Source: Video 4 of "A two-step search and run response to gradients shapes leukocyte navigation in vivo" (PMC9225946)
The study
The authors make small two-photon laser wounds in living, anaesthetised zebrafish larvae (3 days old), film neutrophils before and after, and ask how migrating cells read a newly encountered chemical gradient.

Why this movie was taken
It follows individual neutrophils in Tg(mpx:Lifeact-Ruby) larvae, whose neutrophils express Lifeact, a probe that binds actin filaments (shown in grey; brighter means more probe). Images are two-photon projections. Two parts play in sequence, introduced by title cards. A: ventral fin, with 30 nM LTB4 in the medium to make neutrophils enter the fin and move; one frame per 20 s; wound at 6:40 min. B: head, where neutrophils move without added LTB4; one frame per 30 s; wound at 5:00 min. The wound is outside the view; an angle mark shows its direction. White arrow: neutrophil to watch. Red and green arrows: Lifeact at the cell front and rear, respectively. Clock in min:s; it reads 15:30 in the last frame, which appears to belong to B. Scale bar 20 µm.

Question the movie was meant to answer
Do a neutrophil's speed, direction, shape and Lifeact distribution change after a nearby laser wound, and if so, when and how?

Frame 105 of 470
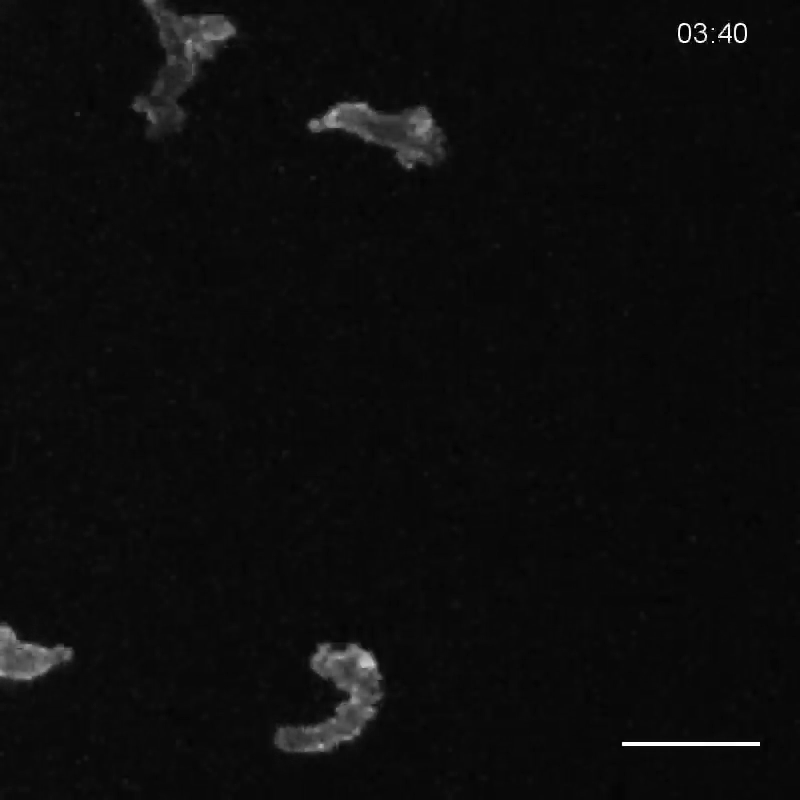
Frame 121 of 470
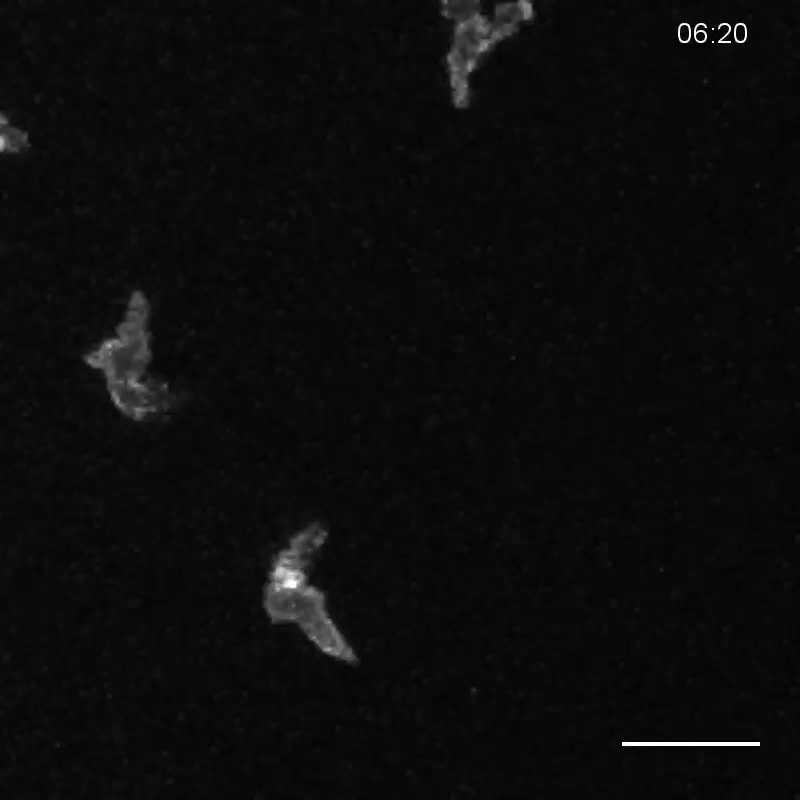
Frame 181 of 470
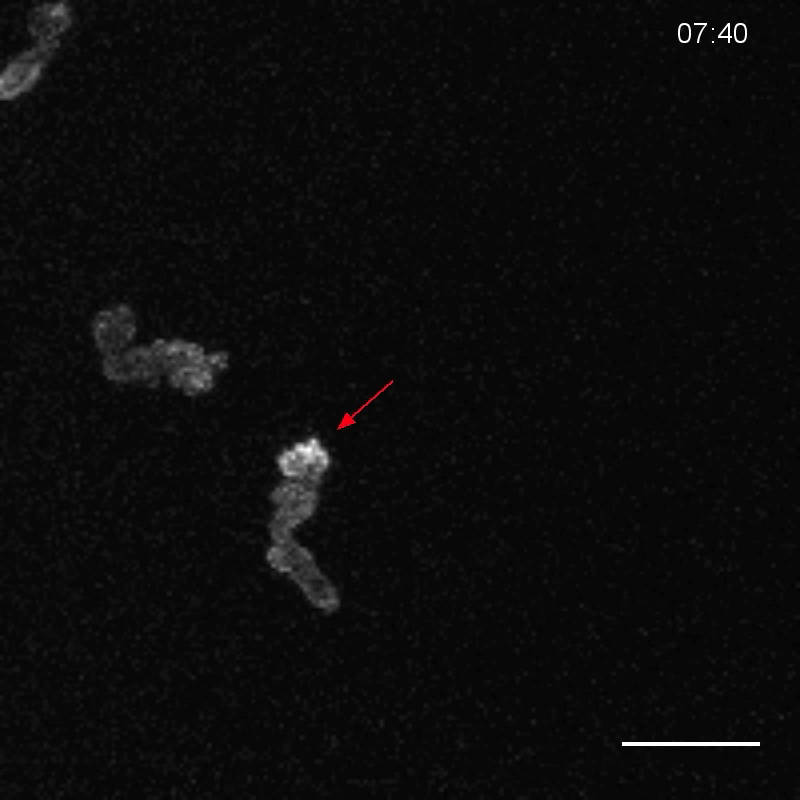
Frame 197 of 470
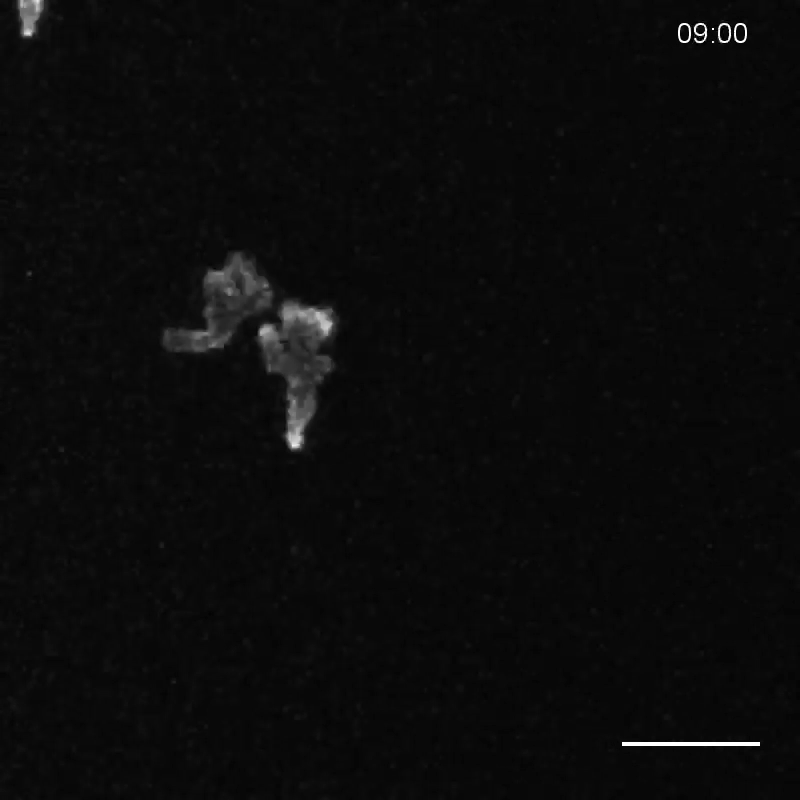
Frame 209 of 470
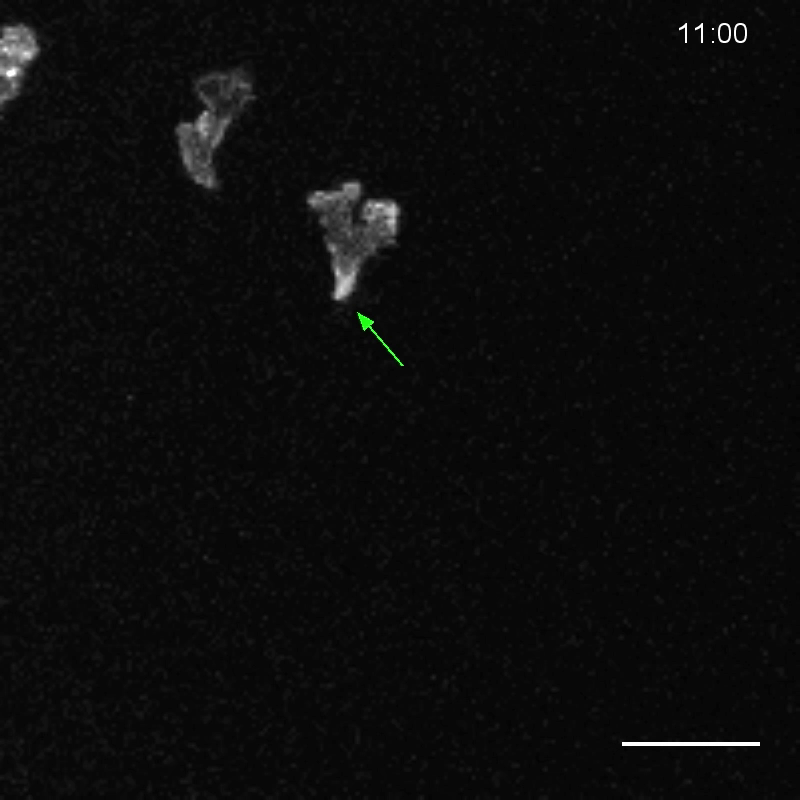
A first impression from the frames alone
Two-phase wound response: a one-minute stall with frontal actin, then a fast run with actin at the rear. Seen: after the 6:40 wound, the followed cell keeps its wound-facing front but gains almost no net distance until 7:40, while Lifeact condenses into a lobed cap at that front. The neighbour nearly stalls in the same minute. From 8:00 both run wound-ward, the followed cell at 15–20 µm/min, and by 9:00–11:00 its densest Lifeact is often at the tail. Known: frontal actin usually drives protrusion and rear actomyosin drives retraction. Inference: a cell already facing the source did not need to stop in order to turn. The sudden rise in attractant may first trigger a global or frontal actin response that uncouples actin assembly from advance (a sampling phase), with rear contractility then starting a committed run. Stalls and frontal Lifeact also occur before wounding, and a small backward shift occurs at the wound, so causation is not proven.

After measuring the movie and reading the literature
Neutrophils pause, then run toward a wound
After a tiny laser wound a zebrafish neutrophil stalled for about a minute with actin gathered at its front and then ran toward the wound as actin shifted rearward, which is the published headline result of this paper, illustrated there with this very cell.

What is missing comes first. None of the movies gives a sham laser exposure, a volume marker or a myosin reporter for this response, so whether the wound caused this pause, and how, cannot be decided here.

The first reader saw a neutrophil pause with actin at its wound-facing front and then run with actin toward its tail. The pixels agree for the followed cell. Between 6:40 and 7:40 it moved a net 0.9 µm while Lifeact in its wound-side half rose from 0.85 to 1.58 times the far half. It then ran at 13-21 µm/min until 9:40; the ratio fell to 1.03 by 11:00, with a bright tail. Rear dominance came late and incompletely. The neighbour also stalled (2.9 µm) but formed no cap, and ran about 40 s later than stated. So stall and run are 2 of 2 cells, the cap 1 of 2.

Against a wound cause in this cell, it had already stalled with frontal actin between about 1:00 and 3:20, with a ratio up to 1.63.

The other movies help, within limits. In V1, one larva, the first four post-wound intervals were slower than 70 of 70 pre-wound windows in the haematopoietic tissue and 67 of 70 in the fin. The fin result fades with longer windows (17 of 68 at six intervals) and equally slow windows recur later. The V5 cell and the head cell slow clearly, the V8 DMSO cell weakly; the head cell shows no rise in wound-side Lifeact while slow.

A caution on timing: the images change abruptly just before the wound label in 7 of 8 sequences, and in V1 the median fin step reaches 28.8 µm/min against a usual 7.5. A longer real gap than the clock shows could explain it and would exaggerate the deceleration. But V4B shows no such change, the tracked V5 and V8A cells take ordinary steps there, and wound signal contaminates several sequences. I rate it about one in three as an influence on Fig. 3B.

As a discovery, this is the paper. Its title and abstract state the two steps; Fig. 3A shows this very cell; Figs 3B-C, S2F-G and S3B-C average the sequence over groups of 21, 18 and 15 cells; the Discussion gives the same idea, which a reviewer also raised. A later model reproduces the slowdown. The observation is confirmed, the causal reading only partly supported, and nothing biological is new.

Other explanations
1. Spontaneous stop-and-go, front Lifeact when slow and rear when fast, independent of the wound. For: 1:00-3:20 in this same cell; the paper reports the same speed-polarity correlation before wounding. Against: V1 CHT 0 of 70 windows. 0.5 for this cell, 0.15 for the averages.
2. Longer real interval than 20 s at wounding, inflating the last pre-wound speeds. For: V1 fin median 28.8 µm/min at frame 115 (usual 7.5, max 10.7) and CHT 19.3; V4A correlation 0.31; the lowest pre-label correlation falls at the wound in V1, V4A, V5 and V8 parts A-D (7 of 8 sequences). Against: V4B shows no drop (0.84); the V5 cell steps normally (4.5, 4.3 µm/min) and the V8A cell barely faster (16.4 after 15.7 and 10.7); wound signal and annotation lower the correlation in V5 and V8 B-D. Contributor in some movies, 0.5; full explanation, 0.1.
3. Non-chemical laser or mechanical shock, or tissue shift. For: CHT cells slow at once; both fin cells shift back together. Against: a wound-directed run follows. 0.25, no sham.
4. Thickness or projection artefact of the cap. For: no volume marker; Lifeact and Utrophin ratios rise together in Fig. S3B, as a thickness change would also do. Against: Utrophin stays below 1 while Lifeact exceeds 1; area is stable. 0.2.

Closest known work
PMC9225946 (opened): same cell, same sequence, same explanation, plus group averages and inhibitors. Nothing biological is left as new; only the time-base caution remains.
PMC12880755 (opened in passages): later branched-cell model that adapts the same experimental speed plots (21 cells) and reproduces the deceleration and acceleration; differs in being theoretical.
PMC10393954, PMC2518103 and PMC10245588: openings of search results only, not opened; background on LTB4 gradients and responses to stimulation.

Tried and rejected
The first track lost the cell at 6:40 because of the large jump; relinking fixed it. V1 phase correlation gave an implausible 61 px and was discarded; V4B drift was under 0.5 px. Late V5 (from frame 104) and late V4B (from frame 428) tracks fragmented (areas near 30-50 µm²) and were not used, so the head cell's run is not measured; V8A frame 145 also fragmented. V8A µm values assume a 20 µm bar; V5 and V4B scales were approximate. The first V8A track failed and was redone. My earlier statement that Utrophin timing differs enough to exclude thickness was too strong once Fig. S3 was opened, and the hidden-gap probability was lowered after checks.

